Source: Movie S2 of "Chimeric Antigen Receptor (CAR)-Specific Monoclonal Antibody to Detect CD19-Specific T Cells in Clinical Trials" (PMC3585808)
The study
The authors raise a mouse monoclonal antibody (clone 136.20.1) against the CD19-binding part (scFv) of a chimeric antigen receptor (CAR) carried by engineered human T cells, and test what it binds and whether it affects T-cell function.

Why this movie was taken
To follow live co-cultures of CAR T cells and CD19+ tumour cells. The T cells were first stained with Alexa Fluor 647-conjugated clone 136.20.1, washed, and mixed 2:1 with Daudi β2m cells, a human B-cell tumour line expressing EGFP (green). Red presumably shows the antibody on the T cells; the caption does not state the colour. A companion movie uses a control antibody against the CAR's Fc scaffold. Single fluorescence panel, Nikon Biostation, fixed focal plane, 37°C. Clock is h:min:sec, 0:00:00 to 12:03:00 over 241 frames, about 3 min per frame (the caption says 2 min intervals for 11 hours). Scale bar 5 µm.

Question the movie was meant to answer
How do antibody-bound CAR T cells and the tumour cells behave together over time, and what becomes of the tumour cells?

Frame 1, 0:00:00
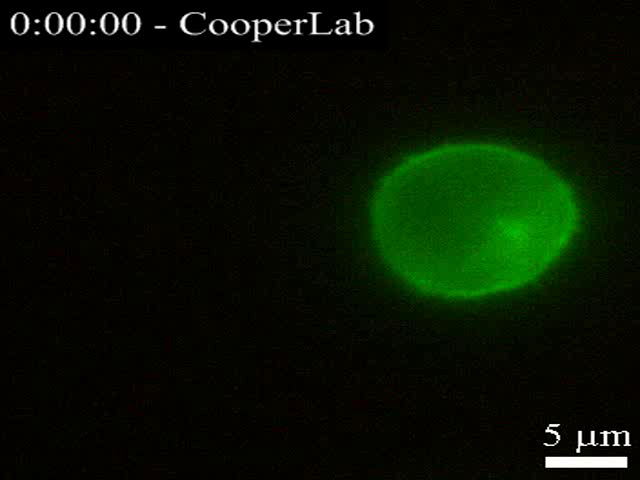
The system is a killer cell and its prey. The CAR T cell carries a receptor whose scFv recognises CD19, a surface protein of B-lineage cells, so it can attack a Daudi tumour cell without needing HLA-presented peptide. In other work, CAR engagement triggers signalling through the receptor's intracellular domains. The T cell then forms a synapse and releases perforin and granzymes, which can drive the target into apoptosis or lysis. Here clone 136.20.1 already sits on the scFv, the very domain that must grip CD19. The experiment therefore asks whether the T cell can still find, hold and kill its target, while the antibody reports where the bound CAR goes.

At the start, one Daudi cell, about 12 µm across, is alone and looks intact. It is probably round, because the picture is stretched along one axis and makes it look oval. It retains EGFP behind a smooth, continuous outline, with no blebs, so its membrane is probably sound. EGFP is strongest at the cell edge and in a patch to one side of a dimmer interior, probably the large nucleus. This pattern suggests that some of the EGFP is membrane-associated, with the patch perhaps marking Golgi or endosomes. No antibody-labelled T cell is detectable in this plane, so contact and attack have not visibly begun.

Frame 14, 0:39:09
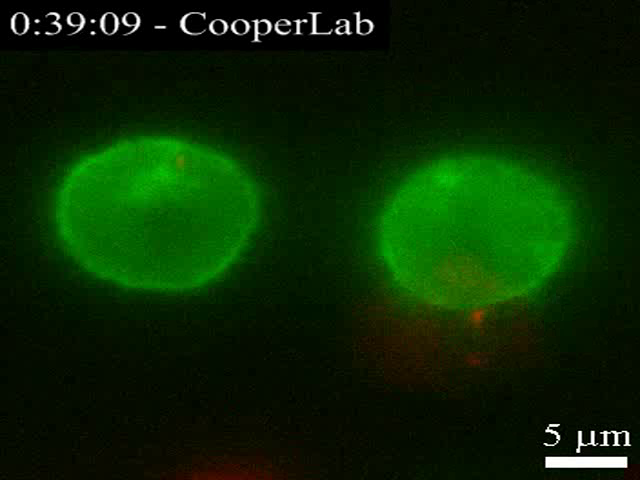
The CAR T cells are now searching for and engaging their target. By 6 min an antibody-labelled T cell crawls in, moving roughly 1–2 µm/min net. It passes a few micrometres from the Daudi cell and probably moves away by 18 min. By 27 min this T cell, or another, lies against the Daudi cell and partly over or under it. Labelled T-cell material is still there at 39 min, consistent with adhesion. Antibody on the scFv therefore does not prevent close association, though CAR–CD19 binding, integrins or chance could explain it.

Clone 136.20.1 is concentrated in a few bright spots over faint cell-wide signal, already before contact. Bivalent antibody has probably clustered CARs and perhaps driven them into endosomes, so these spots cannot by themselves mark a synapse.

A second, intact Daudi cell has arrived, bearing a small antibody spot that could be transferred membrane or out-of-plane T-cell material. The first target retains EGFP without blebbing, so no killing is evident.

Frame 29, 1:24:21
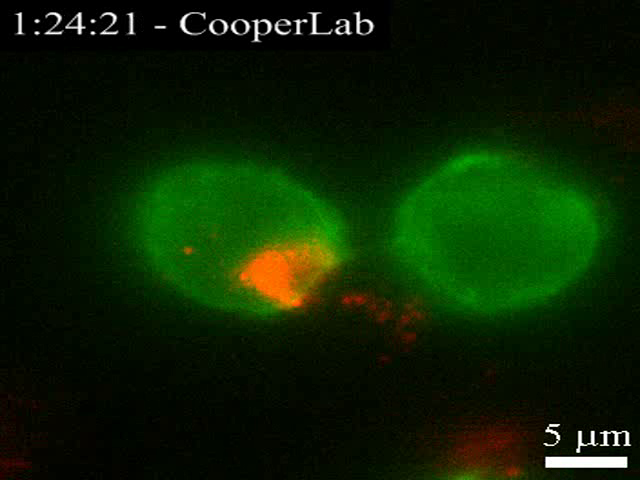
A brightly labelled CAR T cell now holds onto the second Daudi cell, and its CAR gathers from the whole surface into a cap. From 0:48 to 1:06 clone 136.20.1 outlines a T-cell body about 9 µm across, mostly above or below the target, with its outer edge curving around the side facing away from the first target. The label lies below the target at 1:09, is back at the outer end at 1:18, and overlaps the side facing the first Daudi cell by 1:24. Between 1:00 and 1:24 the strongly labelled area shrinks from about 35 to 23 µm². This is probably one mobile T cell polarising its CAR, though Daudi rotation, focus or a change of T cells could contribute. The cap could be CAR gathered at a synapse. At 1:18 it protrudes away from the target, which also fits antibody-crosslinked CAR swept to the T cell's rear.

The dimmer, beaded T cell at the first target lets go. Its label stays beside that target until about 1:00, reaches the opposite side by 1:06–1:12 and has largely left by 1:18. Another bright T cell passes nearby from 1:00 without touching a tumour cell. Both Daudi cells retain EGFP without blebbing, so killing is still not evident.

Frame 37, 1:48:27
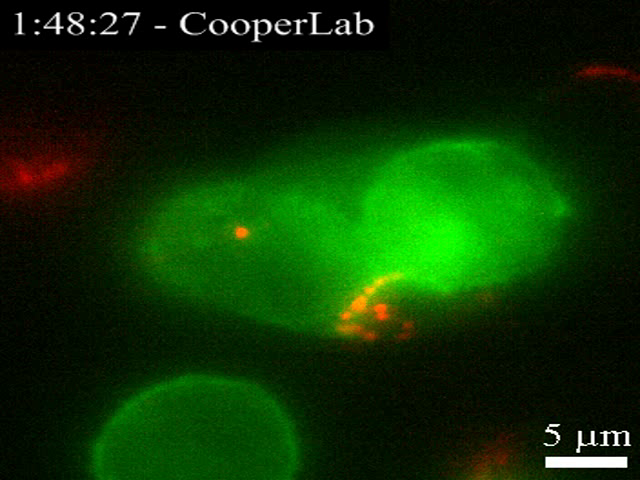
The CAR T cell keeps its hold on the second Daudi cell, and its bound CAR now lines the contact. Clone 136.20.1 stays capped near the side facing the first target from 1:24 to 1:45. By 1:48 it forms a beaded arc about 5–6 µm long against the Daudi edge, with other spots behind it. This suggests CAR microclusters at a synapse, with endosomes deeper in the T cell, although a changed viewing angle could also reveal this pattern. Smaller labelled spots adjoin the cap at 1:33 and probably belong to the same T cell, though a second, dimmer T cell could carry them.

The first Daudi cell grows pointed corners from 1:33, probably actin protrusions or adhesion under tension, and labelled T-cell material touches its far side at 1:45. Its sudden EGFP brightening at 1:48 is probably an overlapping tumour cell. A third, intact Daudi cell arrives by 1:39. None shows blebbing or clear EGFP loss, so killing is still not evident.

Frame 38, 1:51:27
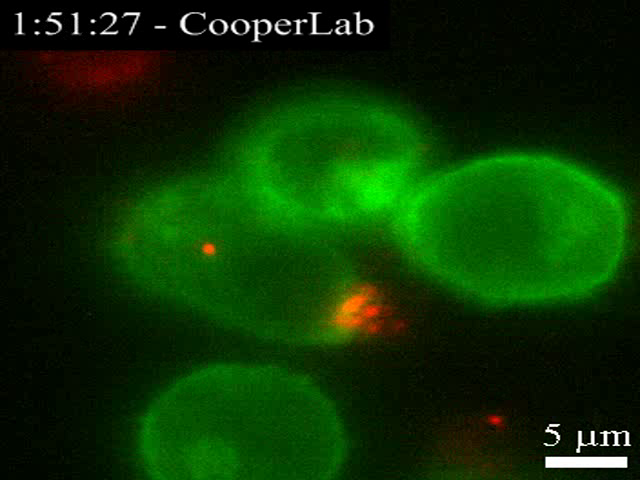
The CAR T cell keeps its hold on the second Daudi cell while a crowd of tumour cells rearranges around it. The beaded arc of clone 136.20.1 condenses within 3 min into a clump about 4 µm across at the same end of the target, and its arm toward the first Daudi cell is gone. Actin-driven clustering could pull CAR inward like this, but a turning or refocused T cell could look the same, so the arc is not firm evidence of a stable synapse.

The bright mass at the first Daudi cell resolves into two intact cells, each about 11–13 µm wide. This supports overlap as the cause of the brightening; full-sized cells separating this fast argue against division. At least four Daudi cells are now present.

The isolated antibody spot shifts about 2 µm with the second Daudi cell, suggesting that it is attached to that cell, perhaps as transferred T-cell membrane. All four retain EGFP without blebbing, so killing is still not evident.

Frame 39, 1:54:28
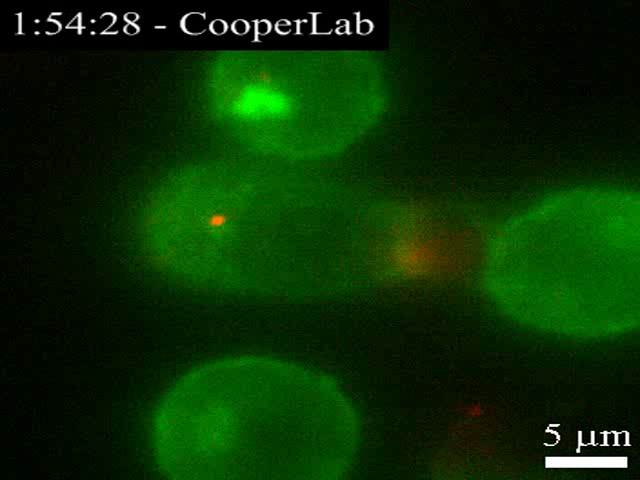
The tumour cells loosen their cluster while the CAR T cell stays at the end of the second Daudi cell. The two upper Daudi cells shift about 5–7 µm in 3 min, opening gaps from their neighbours, so their earlier crowding was probably loose contact rather than firm adhesion. The T cell's antibody cap moves about 6 µm as the target's long axis swings, remaining at the same end, which suggests an attachment that survives the movement. Faint label now extends into the gap toward the neighbouring Daudi cell, so the T-cell body may lie between two possible targets.

The cap of clone 136.20.1 is blurred and dimmer, while the isolated spot stays sharp and moves with its Daudi cell. The T cell has therefore probably shifted out of focus, and the dimming is not evidence of CAR loss.

In the uppermost Daudi cell, the EGFP patch is compact and on the opposite side, probably because the cell rolled. No cell blebs or clearly loses EGFP, so killing is still not evident.

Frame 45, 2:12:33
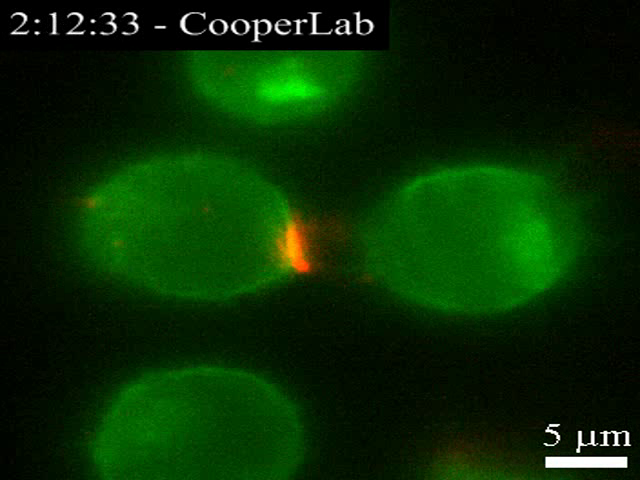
The CAR T cell is consolidating its grip on the second Daudi cell, and its bound CAR now forms a compact plate against the target. Clone 136.20.1 sharpens into a beaded cluster at the target's tapered tip by 2:00, splits into separate clumps at 2:03–2:06, then merges into a bar about 6 µm long at 2:09 and a shorter one of about 4.5 µm at 2:12. CAR microclusters probably coalesced along a synapse, although T-cell rotation could turn a patch edge-on. The plate's return strengthens the case for a lasting contact and confirms that the earlier dimming was mostly defocus.

The target shortens from about 16 to 13 µm and its tip blunts, perhaps as tension relaxes. Faint label beyond the plate is probably the T-cell body, which may also reach the neighbouring Daudi cell.

The isolated spot projects from the target's far margin at 2:09, which fits surface-attached T-cell material. The Daudi cells retain EGFP without blebbing, so killing is still not evident.

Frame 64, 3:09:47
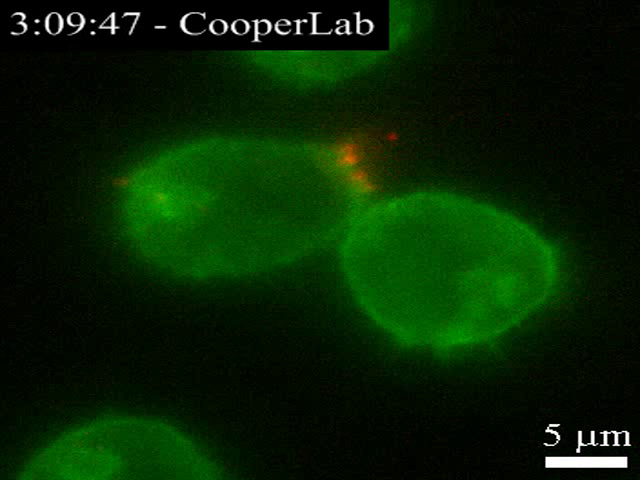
The CAR T cell keeps hold of the same end of the second Daudi cell, but its CAR contact is changing shape rather than settling. Clone 136.20.1 forms a crescent at 2:21, then an open cluster about 4 µm across at 2:30 and a beaded line at 2:42. This sequence fits a patch of CAR microclusters seen partly face-on and then edge-on, supporting the earlier rotation alternative, although actin-driven remodelling could contribute.

At 2:51 the band lies inside the target's EGFP margin, so the T cell may indent or overlap it. Because the T-cell body remains almost invisible, CAR-bearing membrane transferred to the tumour cell is also possible. By 3:09 only dim beads remain, perhaps through defocus, bleaching, dispersal or internalisation.

The target lengthens slightly toward this contact. The neighbouring Daudi cell extends pointed protrusions, then moves against the target beside the labelled patch. Both retain EGFP without clear blebbing, so prolonged contact has not produced visible killing.

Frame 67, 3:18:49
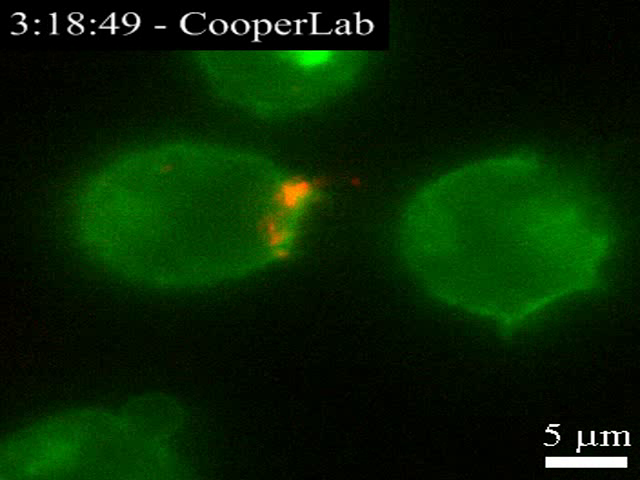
The CAR contact stays on the second Daudi cell as the neighbouring tumour cell breaks away. By 3:12 the neighbour has pulled off, leaving a pointed margin and perhaps a faint tether, and by 3:18 the gap is about 6 µm. Their contact was therefore weaker than the labelled attachment.

Clone 136.20.1 gathers into one clump at 3:12, then spreads along the target's end over about 5 µm and brightens. This recovery makes bleaching or permanent CAR loss unlikely causes of the earlier dimming. By 3:18 some EGFP lies beyond the label, so target membrane may fold around the contact, or CAR-bearing membrane may have transferred. A spot 3–4 µm outward keeps pace with the patch, probably on the unseen T cell or a thin strand.

Another Daudi cell bears a rounded, dim bulge about 4 µm wide at 3:15 and 3:18. No T-cell body touches it in this plane, but a labelled speck sits on its margin near the bulge at 3:15, so a T cell may have touched it earlier. This is the first bleb-like change, but the cell retains EGFP, so death is unproven.

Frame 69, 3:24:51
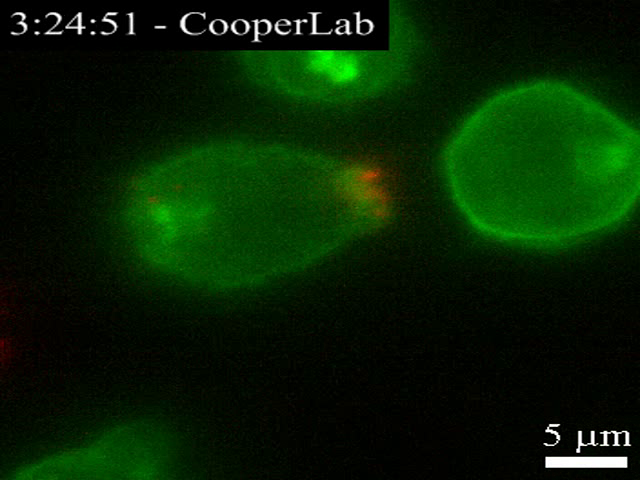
The CAR T cell appears to be pulling on the second Daudi cell through its CAR contact. At 3:21 clone 136.20.1 forms a nearly continuous plate about 5–6 µm long on the target's outer margin. By 3:24 the target has stretched from about 13–14 to 16 µm, tapering to a blunt end where the label sits as short, dimmer streaks. Traction through CAR–CD19 bonds and integrins could draw out such a neck, though the Daudi cell could also be extending itself. The T-cell body remains unseen, so transferred CAR membrane is still possible. With no EGFP beyond the plate at 3:21, the earlier suggestion of folded target membrane weakens.

The neighbouring Daudi cell loses its pointed corners and rounds up behind a smooth EGFP rim, probably by retracting protrusions or rolling. The other cell's bulge is still there at 3:24, only blurred, so it has now lasted at least 9 min and may be a bleb rather than a passing protrusion.

Blurred label appears beyond the bulged cell, probably another T cell arriving after the bulge formed. The Daudi cells retain EGFP, so killing is still not evident.

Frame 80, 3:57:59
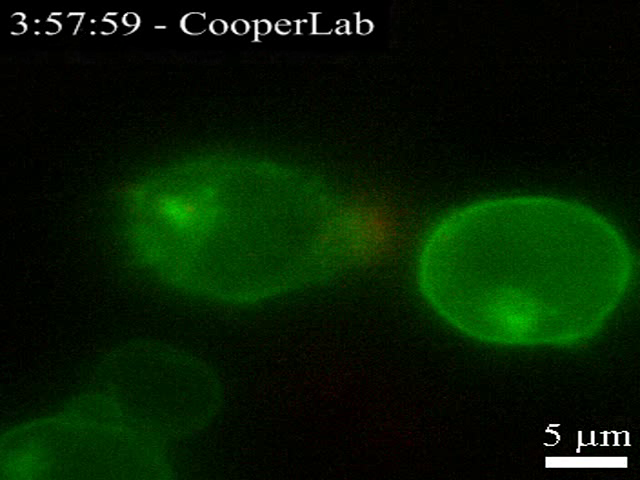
A tumour cell away from the labelled contact is probably blebbing. A dim, thin-rimmed sphere appears indistinctly beyond this Daudi cell's small bulge by 3:30. It is about 8 µm wide by 3:45 and 9 µm at 3:57, with the small bulge still joining it to the cell. In the companion movie, a Daudi cell beside a labelled CAR T cell grows a similar dim, thin-rimmed balloon, and its caption describes a killing event marked by such a fluorescent bleb. Cytosol forced through a weakened cortex could form it, and perforin damage is possible. The cell's EGFP also falls by about a fifth from 3:21, more than in the other Daudi cells. Blurred T-cell label lay nearby at 3:24–3:33, but after the first bulge and without visible contact, so the attacker is unidentified. A separate, dimly expressing cell remains possible.

The CAR contact stays on the second Daudi cell. At 3:33 the neighbouring Daudi cell presses against the labelled end, yet by 3:39 it has withdrawn and the label stays behind, again showing the weaker tumour–tumour adhesion. Clone 136.20.1 sharpens into beads at 3:45 and 3:51, then blurs over a tapered neck, probably through defocus. The target shows no clear blebbing after more than three hours of probable contact.

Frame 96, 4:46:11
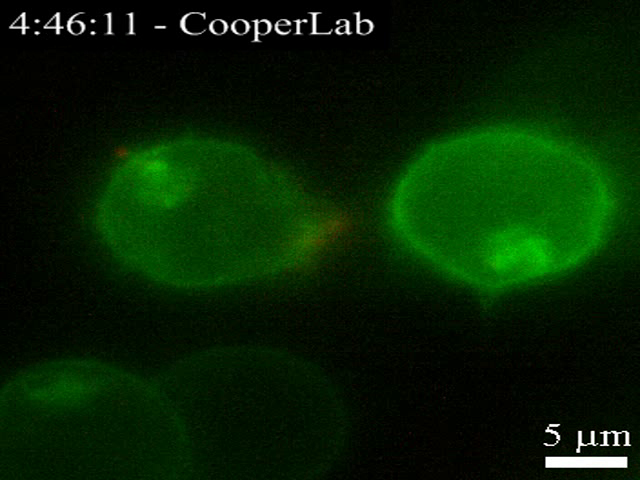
The blebbing tumour cell inflates steadily, strengthening the case for lethal membrane damage away from the visible CAR contact. Its dim balloon grows from about 9 to 13–14 µm in 49 min while keeping a thin rim, and the small bulge at its base merges into the neck by about 4:10. Over the same time the cell's EGFP falls by more than a third, whereas the target and the neighbour hardly dim. Water entering and EGFP leaking through a damaged membrane would do both. Steady growth in one place fits inflation better than a separate cell drifting through focus, although that is not excluded. Blurred T-cell label hovers beside the balloon at 4:01–4:10, but no contact is in focus, so perforin attack is unproven.

The CAR contact outlasts another collision. Clone 136.20.1 forms a beaded plate on the second Daudi cell at 4:07. The neighbouring cell then presses over that end at 4:22–4:31 and pulls away with a point aimed at the label at 4:37, suggesting brief adhesion. The label stays on the target's tapered tip. Tiny labelled specks over the target and on its far margin may be transferred CAR membrane, yet the target remains intact and bleb-free.

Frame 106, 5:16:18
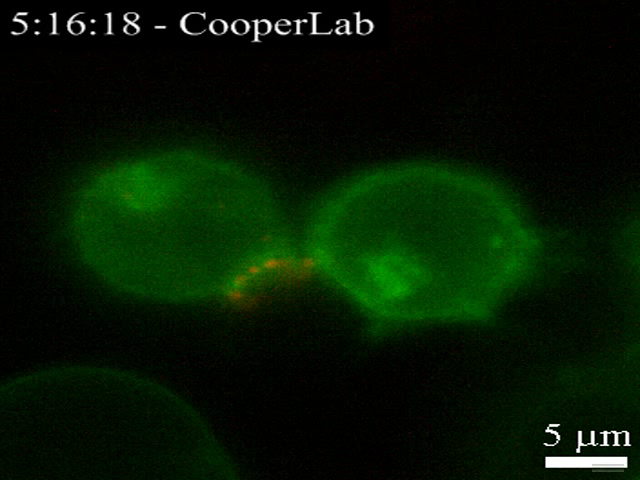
A CAR T cell now probably sits in the notch between two tumour cells, with its CAR contact spread along its surface. At 4:52–5:10 clone 136.20.1 marks an uneven band on the second Daudi cell's tapered end. By 5:16 the taper has largely gone, and distinct beads form an arc about 5 µm across that curves into the target. Faint label lies within its hollow, as expected if CAR microclusters border a mostly unlabelled T-cell body, which weakens transferred membrane as the sole explanation.

The neighbouring Daudi cell points toward the label by 4:55, meets it at 5:01, separates, then touches the arc's end at 5:16. The T cell could be engaging both, although Daudi protrusions alone could explain this. A second labelled T-cell fragment or T cell lies close to the neighbour's outer margin at 5:07–5:13. Neither tumour cell clearly blebs.

The balloon on the other Daudi cell widens from about 14 to 17 µm by 5:13. From 5:01 the wall between balloon and cell body fades and the two share one outer outline, as if the cell's contents were emptying into a single swollen sac. This makes a bleb likelier than a separate cell and ballooning death probable, although nothing here reports membrane permeability.

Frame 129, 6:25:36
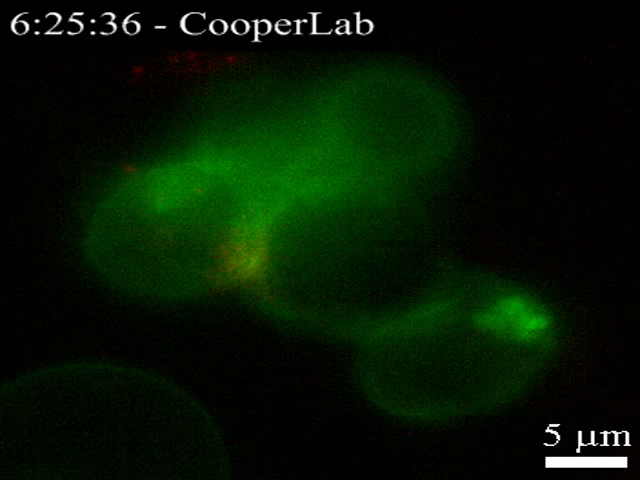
Tumour cells are gathering around the CAR contact, and more of them now show blebs. Clone 136.20.1 re-forms as a beaded band on the second Daudi cell by 5:28, while the neighbour pulls away, then returns to the labelled end by 5:40. Another Daudi cell arrives with a tapered process reaching toward the contact, perhaps by crawling or adhesion. It already carries a compact EGFP patch and a dim, thin-rimmed lobe nearly 8 µm wide, the form seen in the damaged cell of the companion movie.

By 6:25, EGFP-bearing margins surround a dark space about 10 µm across beside the label. This may be the unlabelled T-cell body, although a dim Daudi interior could look similar. The label becomes diffuse where cells overlap, probably through defocus. Separate labelled beads outside the cluster at 6:25 probably mark another T cell.

A dim, swollen cell with one remaining EGFP patch, probably the earlier ballooned cell, returns to view at 5:49–6:01. From 6:10 a rounded, thin-rimmed lobe grows on the neighbour from about 6 to 9 µm within 10 min, probably a new bleb, though overlap with another cell could look similar. The held target retains EGFP without blebbing, so its killing remains unproven.

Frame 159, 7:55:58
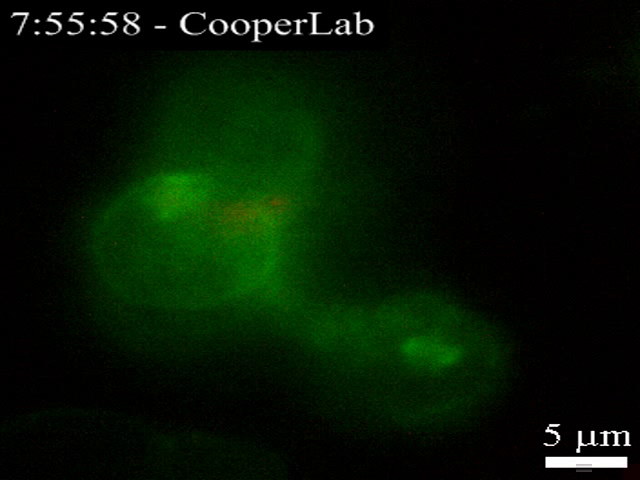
The CAR contact shifts along the second Daudi cell, possibly as another T cell joins it. Labelled beads outside the cluster move closer at 6:40, and by 6:55 form a chain reaching a bright clump on the target's upper corner, about 3 µm from the earlier contact. The target's EGFP patch stays put, so CAR-bearing membrane probably slid or was replaced, rather than being carried by target rotation.

The presumed T-cell space is ambiguous: an EGFP-bearing, rimmed cell fills it from 7:01, but by 7:25 it is dark again between two EGFP-bearing processes. It could be a tumour cell's dim interior, or a T cell briefly overlapped by a tumour cell.

The neighbour's rounded lobe reaches about 9–10 µm by 6:55 beside a brighter EGFP patch, a form that fits a ballooning cell, though a second whole Daudi cell is not excluded. This pair then blurs and is lost from view by about 7:10. The Daudi cell that arrived later, with its own EGFP patch, detaches by 7:25, then returns.

At 7:55, clone 136.20.1 is a dim bar about 5 µm long, through defocus, bleaching or uptake. The target retains its EGFP rim and patch, so hours of apparent contact still have not visibly killed it; blocked CAR, weak signalling or transferred membrane could each explain this.

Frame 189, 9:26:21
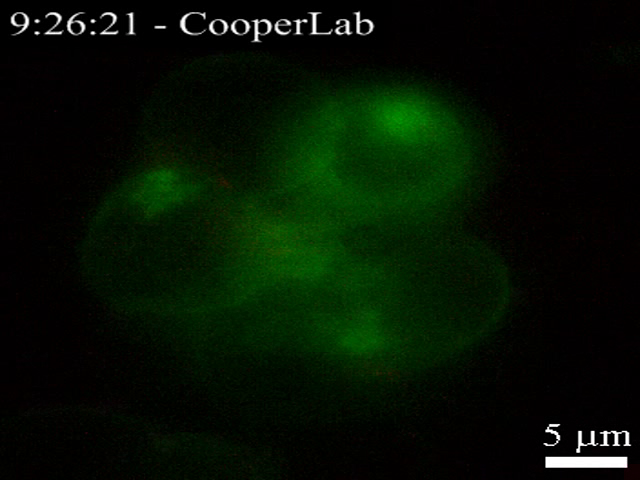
The CAR contact on the second Daudi cell is dispersing or going out of view, while tumour cells pack more persistently around it. Clone 136.20.1 gathers into a clump at 8:11–8:26 and blurs by 8:41. Another set of labelled beads lies along the target's outer margin at 8:17 and again at 8:35, probably a passing T cell. By 8:56 the contact forms two patches, one on the target and one about 4–5 µm beyond it. Only two small beads and haze remain at 9:11, and traces at 9:26. CAR uptake and degradation, bleaching, defocus or T-cell departure could each explain this.

The outer label lies along a nearly dark space with a thin EGFP rim, about 11 µm across from 8:41 to 9:26. The rim makes a tumour cell or a bleb likelier than a T cell. Its interior looked brighter at 8:41, but a bright cell moves in alongside, so overlap is likelier than sudden lysis.

The later-arriving Daudi cell now stays joined to the cluster, with a dim, thin-rimmed lobe and a compact EGFP patch at its base, so it may be damaged too. The target's interior dims, partly because overlapping cells move, yet its rim and patch persist. Killing of the target remains unproven.

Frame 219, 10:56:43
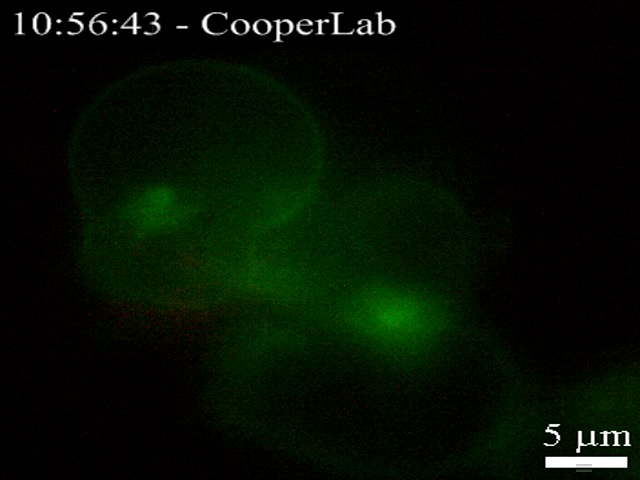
The second Daudi cell, held for hours, is probably ballooning, so the T cell's main target now shows the same sign of damage as its neighbours. The dim space beside it has a thin, continuous EGFP rim, so it belongs to a tumour cell. It widens steadily from about 13 µm at 9:41 to 17 µm at 10:41, then measures about 16 µm. From about 10:05 the sphere and the target's shrinking lobe share one figure-eight outline, and by 10:38 no wall is visible between them, with the target's EGFP patch inside the sphere near the neck. In the companion movie a Daudi cell inflates in this way beside its T cell. Perforin damage letting water in is a likely cause. A separate, overlapping Daudi cell is less likely but possible, because the sphere began near normal cell size. The sphere's brighter filling at 9:41–9:56 is probably another tumour cell passing behind it. A second large, dim profile with a thin rim appears in the cluster from 9:41.

Clone 136.20.1 returns as scattered beads by 10:11, then as a hazy arc along the target's opposite margin at 10:56, so the earlier loss was not complete bleaching or degradation. Separate label about 5 µm away at 10:41 suggests T-cell movement or a second T cell.

